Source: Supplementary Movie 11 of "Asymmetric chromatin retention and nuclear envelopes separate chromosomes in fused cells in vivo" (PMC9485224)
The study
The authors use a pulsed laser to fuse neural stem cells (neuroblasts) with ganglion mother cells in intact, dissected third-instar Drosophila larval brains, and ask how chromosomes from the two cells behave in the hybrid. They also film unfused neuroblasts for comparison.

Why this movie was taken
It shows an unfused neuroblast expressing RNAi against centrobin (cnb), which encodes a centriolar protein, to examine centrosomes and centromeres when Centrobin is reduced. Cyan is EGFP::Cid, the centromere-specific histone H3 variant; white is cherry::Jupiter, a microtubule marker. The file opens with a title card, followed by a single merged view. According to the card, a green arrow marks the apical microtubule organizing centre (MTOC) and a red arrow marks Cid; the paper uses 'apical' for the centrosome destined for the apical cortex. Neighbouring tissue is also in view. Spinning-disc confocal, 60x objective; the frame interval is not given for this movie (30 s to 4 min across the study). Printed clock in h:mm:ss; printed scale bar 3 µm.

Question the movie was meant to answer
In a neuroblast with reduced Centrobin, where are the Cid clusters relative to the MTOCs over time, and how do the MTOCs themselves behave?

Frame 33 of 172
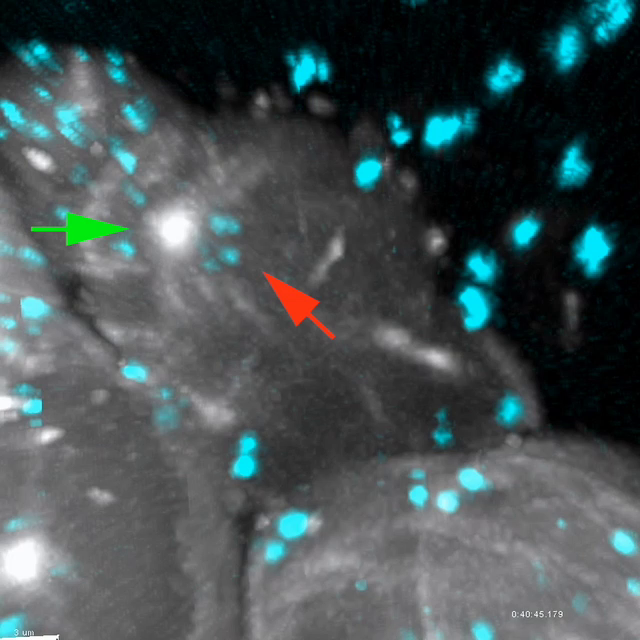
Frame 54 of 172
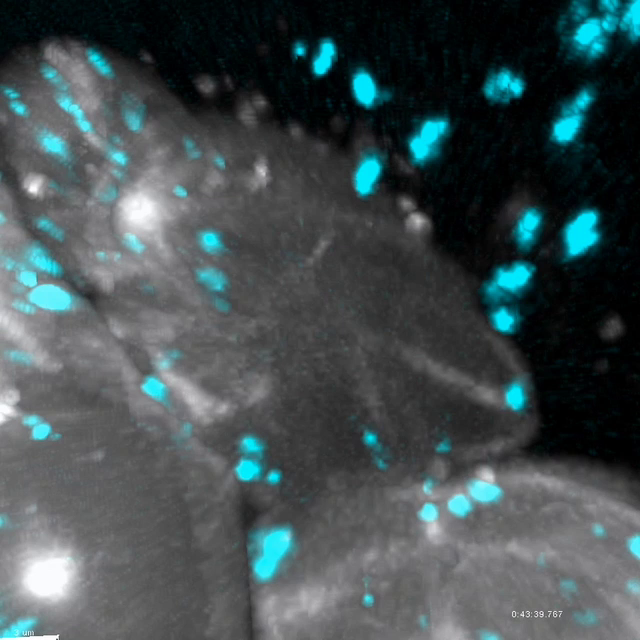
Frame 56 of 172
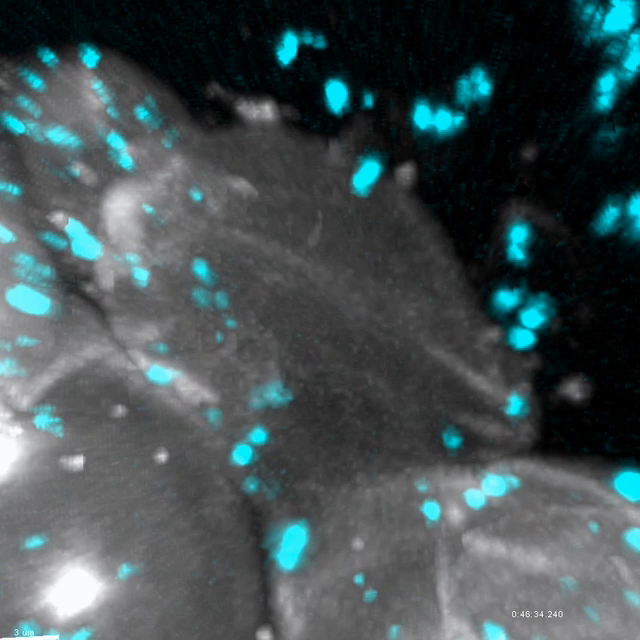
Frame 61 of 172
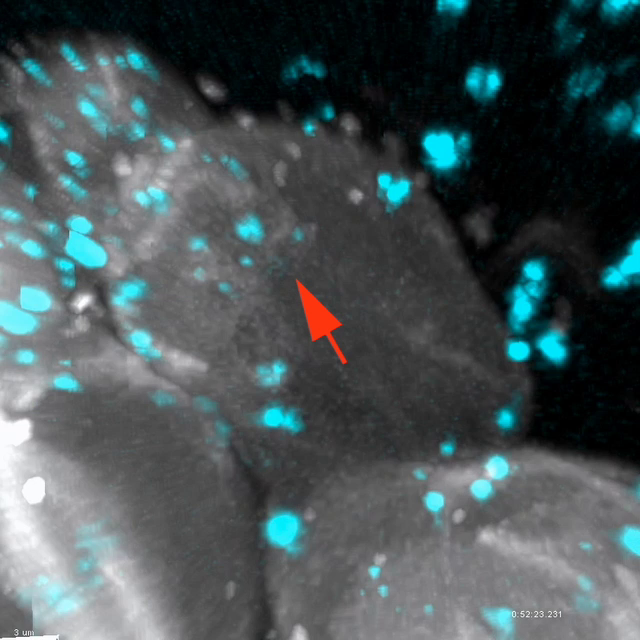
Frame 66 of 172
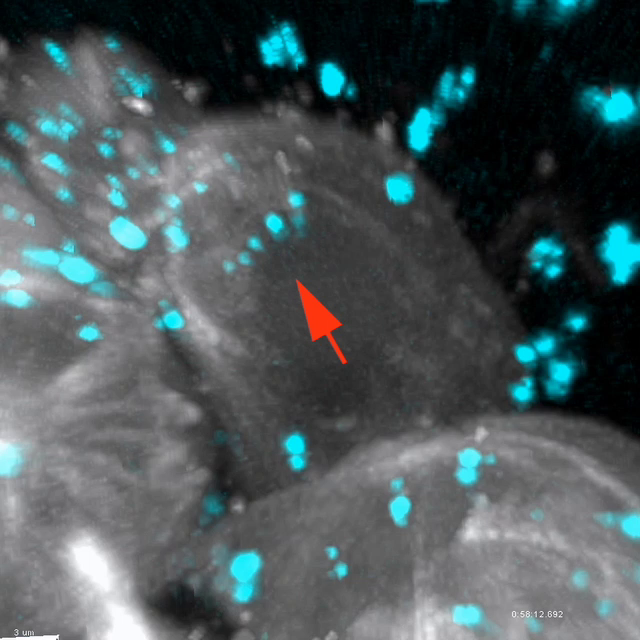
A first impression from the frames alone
Division axis is roughly restored in the next mitosis although the apical aster was lost in between. Seen: at about 0:40 the axis runs from the aster on the tissue side to a rod in the lobe at the opposite outer corner. After an interphase with no visible stable aster, the spindle (146) and central-spindle rod (151-152) run between nearly the same two cell regions. By eye the projected axes differ by only about 20-25 degrees, and the small lobe forms in a similar place. Established: the interphase aster is thought to carry division-axis memory in larval neuroblasts, and losing it can loosen the axis. Inference: some other cue, such as a persistent apical cortical domain, contact with the neighbouring tissue or the old midbody site, may restore the axis here. This was not pointed out in the notes.

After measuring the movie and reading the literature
Stem cell divides along nearly its old axis
One fly neural stem cell (1 of 1) with reduced Centrobin lost its visible resting-stage microtubule star, set up its next division about 65 degrees off its earlier direction, and swung back to within about 24 degrees of it in the flat view, which fits the range already published for such cells.

This rests on one cell (1 of 1), in projection, with the first axis read from a remnant. Three decisive tests could not be run: 3D angles, a polarity or daughter-cell marker, and repeats. None of five other movies contains two successive spindle axes.

The movie opens just after a division. A bright aster sits on the tissue side, and a rod, probably the last central spindle's remnant, lies toward the outer lobe. The line joining them is at 26-28 degrees. This proxy holds up: after the next division it gives 46-51 degrees against a spindle at about 50, and in wild-type Movie 8, 93-95 against 97.

Centrosomes reappear at 90-93 degrees, some 65 degrees off the old axis, then swing to 55 and 45; the spindle settles at 47-56. Old and new axes thus differ by about 24 degrees. The reader's number is right, but the off-axis start and correction went unmentioned. The paper's Fig. 4d appears to show the same cell turned by about 43 degrees, with the same sequence and a difference of about 27 degrees.

That figure also cuts against part of the finding. At -39:00 it still shows an apical aster, at about the time the movie seems to have lost it. None is visible at -9:00. The aster-free period is therefore real but shorter than the movie suggests, and a faint aster beyond that cannot be excluded.

The result is not surprising. Published control neuroblasts deviate by 18-24 degrees on average, or 28 in another study, and sas4 mutants by 33 +/- 26. Random axes would project this close 13% of the time, and moderate tilts allow a true angle of 22-51 degrees. A smaller turn of about 23 degrees also occurs in the wild-type control.

The proposed explanation is already a published model. The last-born daughter supplies a cue parallel to the centrosome, and the source laboratory showed in 2020 that spindles misoriented by disturbed Polo/Centrobin asymmetry realign, conserving the axis. That case had two active interphase asters; this one loses its aster.

Verdict: the geometry is seen; the cause is not. Retained polarity is the likeliest reading, but chance, confinement by neighbours and residual aster activity remain possible. It is a single example of a known behaviour, largely displayed in the paper's own figure, though the passages read never compare successive axes.

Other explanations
1. Chance alignment (about 10-15%): 13% for random directed axes. One cell cannot exclude it.

2. Residual aster or weak knockdown keeps the memory (about 20%, not exclusive). For: Fig. 4d shows an apical MTOC still present at -39:00; a reviewer noted that RNAi efficiency was not shown; bright neighbouring tissue hides faint asters. Against: none visible at -9:00, and the new asters appear about 65 deg off axis.

3. Confinement by neighbours or cell shape (about 20%, not exclusive). For: the cell sits between two lobes and a residual lobe lies in a similar corner after both divisions. Against: axis memory is published for isolated neuroblasts. Not separable here.

4. Tissue rotation or drift (under 10%): none detected, by a weak test.

5. Large 3D difference hidden by projection: up to about 70 deg if tilts reach 45 deg. Fig. 4d is turned mainly in the image plane, so it does not settle depth.

6. Wrong rod (about 10%): a second small rod at frame 33 would give a first axis of about 9 deg and a difference of about 41. The large rod is favoured because microtubule bundles run along it into the lobe, and Fig. 4d at -39:00 shows a bundle in the matching place.

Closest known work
PMC7433902 (Gallaud 2020, opened; same laboratory), nearest. Same: disturbed Polo/Cnb centriole asymmetry gives misoriented early spindles that realign, 'ensuring normal asymmetric cell divisions along a conserved axis between successive mitoses'; consecutive orientation plotted. Differs: two active interphase MTOCs rather than loss.

PMC6138640 (Loyer and Januschke 2018, opened). Same: axis partly kept without the centrosome cue (sas4 33 +/- 26 deg, n=50; controls 18-24; GMC ablation 36 +/- 20; both 49 +/- 28), and it proposes the last-born daughter as the second cue. Differs: not cnb; 3D, many cells.

PMC10074082 (2023 Spd2 paper, opened). Same: loss of interphase centrosome activity with 3D consecutive axes (control 28 +/- 20 deg; perturbed means 40-60, larger when the centrosome detaches). Differs: Spd2/Fzr.

PMC9485224 (source, opened).

What is left as new: one cnb RNAi cell with an old-versus-new projected angle. Not checked: the 2010 interphase-aster paper (not in the open collection under the id I tried) and the 2013 Centrobin paper (seen only as a reference); either could already contain this case.

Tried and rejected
Phase-correlation of neighbouring lobes gave inconsistent jumps. The first rotation search gave suspiciously identical scores; its replacement is still weak. Peak brightness as a measure of aster loss is contaminated by neighbouring tissue. My first reading, that the aster was gone by 0:52, was withdrawn: Fig. 4d shows it at a matching time. The rod's own tilt was rejected as an axis measure. Movies 2, 6, 8, 9 and 13 have no paired spindle axes. A search for the bld10 paper did not return it.

